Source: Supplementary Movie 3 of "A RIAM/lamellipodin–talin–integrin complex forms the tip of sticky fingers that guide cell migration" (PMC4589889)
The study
The authors use bimolecular fluorescence complementation (BiFC) in living cells to visualise a complex containing RIAM (an effector of the GTPase Rap1), talin and integrins, and test where it is found, how it is regulated and what it does in cell protrusion.

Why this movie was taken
It repeats in NIH-3T3 mouse fibroblasts, which form large lamellipodia, an experiment first done in U2-OS cells. Cells express RIAM fused to one half of Venus (VN), integrin αIIbβ3 with the other half on the αIIb tail (VC), and mCherry-LifeAct, and were plated on fibrinogen for 2 h. Venus fluoresces only when its halves come together. Panels, left to right: LifeAct (filamentous actin, greyscale), BiFC (greyscale), overlay (LifeAct red, BiFC green). Spinning disk confocal microscopy (SDCM label). No clock is printed; the interval for this movie is not stated, though the methods give 5 s as typical. 13 frames. Scale bar 5 µm.

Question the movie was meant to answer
Where in the cell is the BiFC signal, and how does its distribution relate to actin and to the cell edge over time?

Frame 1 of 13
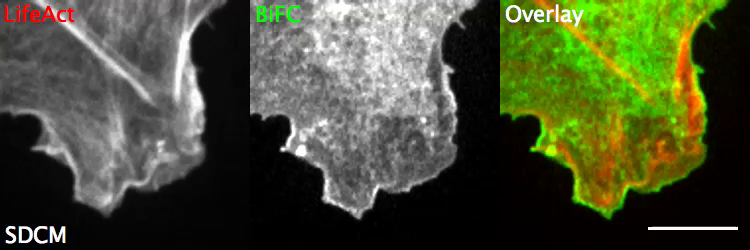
This fibroblast is spread on fibrinogen, the ligand for its introduced integrin αIIbβ3, and has a thin lamellipodium along its free margin. In such sheets, actin polymerises against the membrane, pushing it out while the network flows rearward; integrins must bind the matrix for the protrusion to hold. From other work, active Rap1 brings RIAM to the plasma membrane, RIAM recruits talin, and talin binds the integrin β tail and switches the integrin to high affinity. Venus halves on RIAM and the αIIb tail report the two coming close together; talin itself is unlabelled. Because Venus complementation is generally close to irreversible, the signal tracks where joined complexes reside, not their assembly and disassembly.

At this moment RIAM–integrin complexes line the lamellipodial margin as a thin, nearly continuous rim, lying at or just outside the LifeAct signal. Behind it, the sheet is relatively poor in complex, while mottled signal over the cell body probably marks complexes in the surface membrane and a few bright puncta may be vesicles or small adhesions. Thick actin bundles run inward, without matching BiFC enrichment, and a bent actin ridge lies behind the sheet, perhaps an older edge or a fold. Edge-on membrane could brighten the rim, and one frame cannot show whether this margin is advancing.

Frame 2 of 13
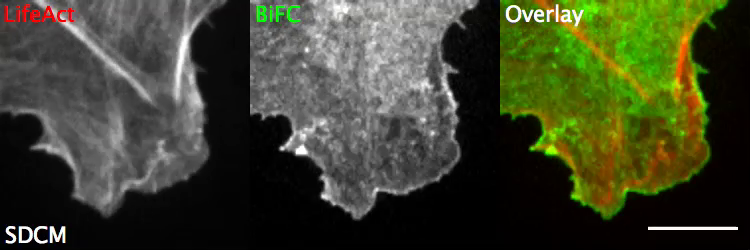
The lamellipodium is pushing out at its rounded lobe. The lobe's outermost and lower margins advance about 0.2 µm in this one step, while its upper flank, the neighbouring pointed tip and the thick actin bundles do not move. RIAM–integrin complexes still form a thin rim along the lobe's new outline, so they keep to the moving edge rather than being left behind as a line. They may travel with the advancing membrane or be resupplied from the plasma membrane; the frames cannot separate these.

Behind the side margin, LifeAct weakens where a dense actin band lay. The whole cell dims in both channels in this step, so about half of that loss is imaging; the rest fits filaments disassembling or spreading into a thinner sheet. The complex-rich rim persists there. Along this edge the rim is in fact brightest beside the dense actin band and in the recess between lobe and tip, where membrane or cell thickness may raise both signals together.

Two bright BiFC puncta near the rear of the lobe stay almost in place, which fits substrate-anchored complexes somewhat better than moving vesicles. With a single step, sustained advance is not yet established.

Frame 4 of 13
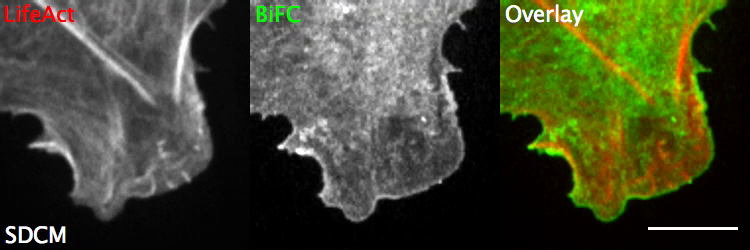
The lamellipodium is now advancing steadily. The lobe's front moves out by 0.2–0.4 µm over the two steps, and the recess between the lobe and the neighbouring pointed tip fills fastest, by up to about half a micrometre, while that tip broadens into a blunt, rounded protrusion. The lobe's scalloped lower margin also smooths out, as expected if actin polymerisation fills in the recesses between slower points. RIAM–integrin complexes remain a thin, continuous rim on each new outline and leave no bright trail behind, strengthening the case that they stay with the leading membrane.

Just behind this margin, short LifeAct-rich spikes become distinct, and the near-edge part of the bent ridge opens into a loop. The spikes are probably microspike-like bundles in the remodelling network. Where the clearest one meets the membrane near the lower corner, the BiFC rim is about one and a half times as bright as its neighbours, although the spike's shaft is not. Complexes may therefore gather at the membrane end of a microspike, where talin-bound integrin would meet growing filaments; locally thicker membrane could also contribute.

The two interior puncta still hold position as the edge moves, again favouring substrate anchoring, though a docked vesicle would look similar.

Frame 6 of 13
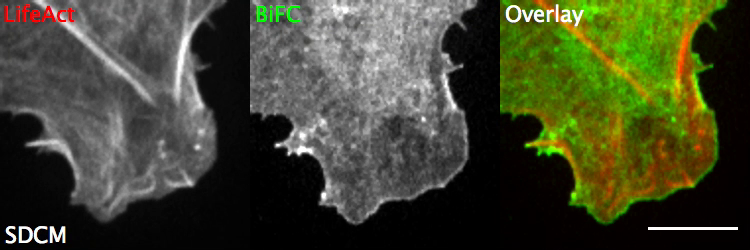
The lamellipodium is remodelling unevenly. Its outer margin advances by another 0.25–0.3 µm and its upper flank by up to half a micrometre, while the recess between lobe and blunt tip keeps filling more slowly. The side margin just above the lobe instead bulges by about 0.1 µm, then withdraws by about a quarter of a micrometre, leaving a small step. RIAM–integrin complexes line both the advancing and the withdrawn membrane. Their rim dims where the side margin bulges and brightens by about a third when it pulls back, with LifeAct rising too. Rim brightness is therefore not a simple measure of protrusion; withdrawal may crowd or fold the membrane, concentrating complexes already there.

Near the lobe's lower corner, short actin spikes become joined by an arc along the margin, and the edge turns angular. The rim is still about 1.4 times brighter where the spikes' common end meets the membrane. Two LifeAct spots inside the lobe brighten and keep nearly still as the edge moves ahead, without matching BiFC enrichment, so complexes do not simply collect wherever actin is dense.

Finger-like projections carry the complexes too. One on the side margin starts to tilt away from the lobe with a bright tip, and one on the opposite margin lengthens slightly as small spikes begin to form beside it.

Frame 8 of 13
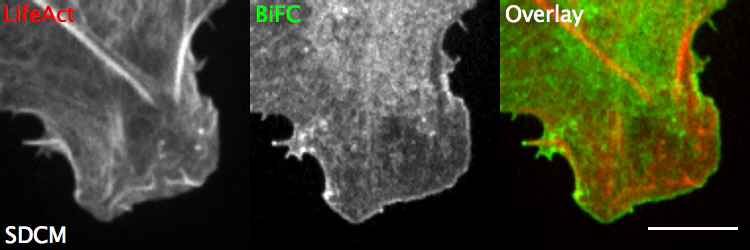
The lobe now grows mainly at its flanks, while its outermost margin slows to 0.1–0.2 µm over the two steps. The margin around the lower corner moves out by 0.2–0.35 µm, spread over both steps, and the shoulder next to the withdrawn side margin pushes out by 0.3–0.5 µm until it is squared. This suggests locally controlled polymerisation rather than uniform expansion of the sheet.

A thin rim of RIAM–integrin complexes follows both new outlines, although the actin behind them differs: a LifeAct streak appears under the shoulder, whereas the lower actin arc stays nearly in place and fresh sheet extends beyond it. Along its length the arc is no richer in complex than the sheet around it.

Finger-like protrusions keep the complexes. On the opposite margin, a slender actin-cored projection continues to lengthen, and its tip, bright from the start, stands out more as its shaft thins and dims; two small spikes grow from its base. On the side margin, a finger about 1 µm long swings farther away from the lobe while keeping its complex-rich outline. Beside the blunt tip a new actin bundle reaches the edge, and its end is about a third brighter than the rim around it. Tip enrichment could deliver primed integrins to new matrix, but these frames do not test adhesion. The interior puncta remain almost fixed.

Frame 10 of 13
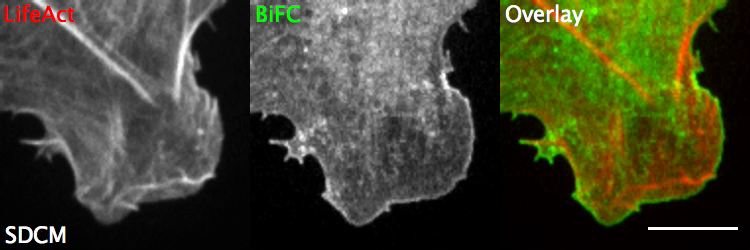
The lamellipodium keeps advancing, by about 0.2 µm along its outer margin over the two steps and by 0.3–0.5 µm at the upper part of the shoulder, which rounds out and partly fills the step beside the withdrawn edge. The fastest growth therefore remains at this flank. Behind the shoulder, parallel LifeAct streaks become clearer, probably filaments gathering into small bundles or ribs.

At the lower corner, separate actin segments merge into one continuous arc that reaches the margin. Its membrane end slides almost a micrometre along the edge toward the lobe's front, and the edge has a small notch there. In other fibroblasts, bundles drift sideways along the membrane and fuse, driven by tip polymerisation against rearward flow (PMC7296148); similar drift could build this arc. The bundle beside the blunt tip shifts in the same direction. RIAM–integrin complexes trace the notch and outer outline but do not light up the arc, and the arc's end is no longer brighter than the rim, so tip enrichment was temporary.

On the side margin, the tilted finger folds back until it lies nearly parallel to the cell edge, as a poorly anchored filopodium might. The opposite projection lengthens by about another 0.1 µm while its tip enrichment weakens, so concentration at the tip was not a stable state. One interior LifeAct spot fades without travelling, through disassembly, dispersal or slight defocus.

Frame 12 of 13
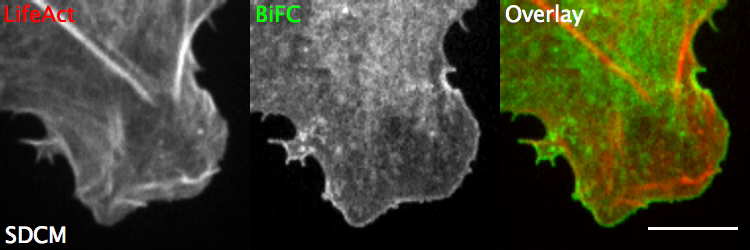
The lamellipodium keeps changing where it protrudes. Its outer margin advances by another 0.2–0.3 µm, shared between the two steps, while the shoulder above it flattens and draws back by up to a quarter of a micrometre, so the rounded front becomes bluntly angular. Actin assembly probably still outpaces rearward flow at the middle of the front but no longer does at the shoulder. RIAM–integrin complexes remain a thin rim along both the advancing and receding stretches, and stay brightest in the narrow recess above the shoulder.

At the lower corner, the actin arc's end now juts out as a short spike after sliding about another half micrometre along the edge. BiFC signal borders it but is no stronger than on the neighbouring rim, and the arc itself stays unenriched. Because this end keeps moving with the margin, my suggestion that the bundle drifts along the membrane is strengthened. The smaller bundle beside the blunt tip drifts the same way, and its end does stay brighter than its surroundings.

The folded finger on the side margin has merged into the cell edge, leaving only a short stump. The remaining LifeAct spot in the lobe holds its place as the edge moves away, consistent with a substrate-anchored structure. The blunt tip and the opposite projection change little, though the two spikes at the projection's base still lengthen; all keep their complex-rich outline.

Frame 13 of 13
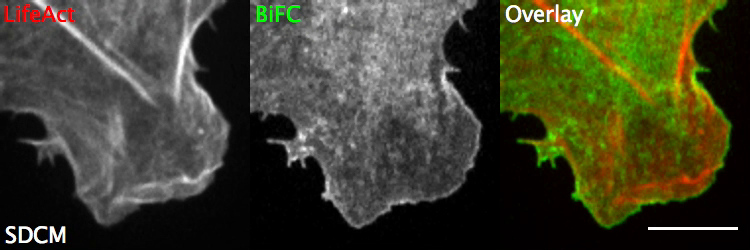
The lamellipodium ends the movie still reshaping locally. Parts of its outer margin edge out slightly, up to about 0.15 µm, while the shoulder draws back further, so the front comes to a blunt point. Beside the shoulder, the bright hooked recess in the side margin opens into a nearly straight edge, and the stump there lengthens slightly into a small spike. LifeAct gathers into a dense band along the retreating shoulder, probably as filaments behind it are compressed together, but the RIAM–integrin rim hardly brightens with it. The former recess also stays bright after straightening, so a curled edge alone does not explain its strong signal; crowded membrane or extra complexes may remain there.

At the lower corner, the actin arc persists with little change and its end slides a little farther along the edge. Nearer the blunt tip, the smaller bundle now lies flush along the lower margin, with brighter BiFC signal where it meets the edge.

Near the opposite margin, several BiFC puncta hold position while the fine network between them rearranges, suggesting anchored or docked complexes within a more mobile membrane pool.

Across the movie, RIAM–integrin complexes stay at protruding, stationary and withdrawing edges. They avoid the shafts of actin bundles but are often brighter where a bundle ends at the membrane. That places them where they could prime integrins for new matrix contacts, but does not show that they drive protrusion.

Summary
At the margin of this fibroblast, actin polymerisation pushes thin membrane over fibrinogen, while RIAM–integrin complexes occupy the edge. From other work, Rap1 binds RIAM, and RIAM brings talin to the membrane to activate integrins (PMC3327698). The interval is not stated; if it is the typical 5 s, the 13 frames span about 1 min.

The lobe's outer margin advanced 1.2–1.5 µm overall, but unevenly. In frames 1–4 the lobe pushed out, its scalloped lower margin smoothed and the recess beside the blunt tip filled fastest. In frames 4–6 the side margin bulged, then pulled back, leaving a step. In frames 6–10 the shoulder grew most while the outer front slowed without stopping. In frames 10–13 the front kept moving, the shoulder drew back by about a quarter of a micrometre or more and the step opened out. Actin spikes behind the lower margin (frame 4) joined into an arc (frames 8–10) that lasted to the end, its membrane end sliding about 2 µm along the edge. A finger on the side margin tilted, folded back and merged with the edge (frames 6–11), while one on the opposite margin lengthened by about 0.7 µm. Complexes outlined every new edge, while the thick interior actin bundles hardly moved.

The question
BiFC signal forms a thin rim at the cell edge, with mottled signal over the cell body, scattered puncta and weaker signal inside the lobe. The rim lies at or just outside LifeAct and follows the advancing lobe (frames 1, 4, 8, 10, 13), but it also lines slow and withdrawing margins. The shafts of thick bundles and of the arc are not noticeably enriched (at most about 10% over their surroundings, against LifeAct 1.5–2 times), yet the rim is often 1.3–1.6 times brighter where a small bundle ends at the membrane (frames 4–6 at the lower corner; frames 7–13 beside the blunt tip).

The movie answers location and its relation to actin and edge clearly, but only for one cell. On enrichment, the lobe's rim is 1.5–2 times as bright as the sheet behind it, whereas a membrane marker in similarly imaged NIH-3T3 cells (Supplementary Movie 12) shows almost no such rim on smooth protruding edges (mostly 0.9–1.1 times). Edge-on membrane alone is therefore unlikely to explain it, although those are different cells and a different marker. The movie does not show talin, integrin activation, complex turnover or whether complexes drive protrusion.

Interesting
1. The side margin's rim dimmed as it bulged (frame 5), brightened as it withdrew (frame 6), and stayed bright in the recess through frame 13, even as that straightened. Membrane crowding or folding may concentrate complexes: the membrane marker also brightens along withdrawing side margins in Supplementary Movie 12. New recruitment is still possible. I am moderately confident. Imaging BiFC and a membrane dye in the same cell would test it.

2. Spikes at the lower corner had complex-rich ends (frames 4–6), then joined into an arc whose end slid along the edge and mostly lost that enrichment (frames 9–12). Complexes may mark bundles that push on the membrane and leave those folding into the sheet; in other fibroblasts bundles drift sideways and fuse (PMC7296148). The drift is clear; the link to enrichment rests on one bundle. Following many bundles with a tip marker such as VASP, and blebbistatin to slow rearward flow, would test it.

3. BiFC signal marked the tip of the slender projection on the opposite margin from the start, stood out most in frame 8, then weakened (frame 10) while the projection kept extending and nearby puncta stayed almost fixed. Mobile and anchored pools may coexist, though focus could explain the fading. Confidence is low to moderate. FRAP or photoactivation, with paxillin and vesicle markers, would separate these.

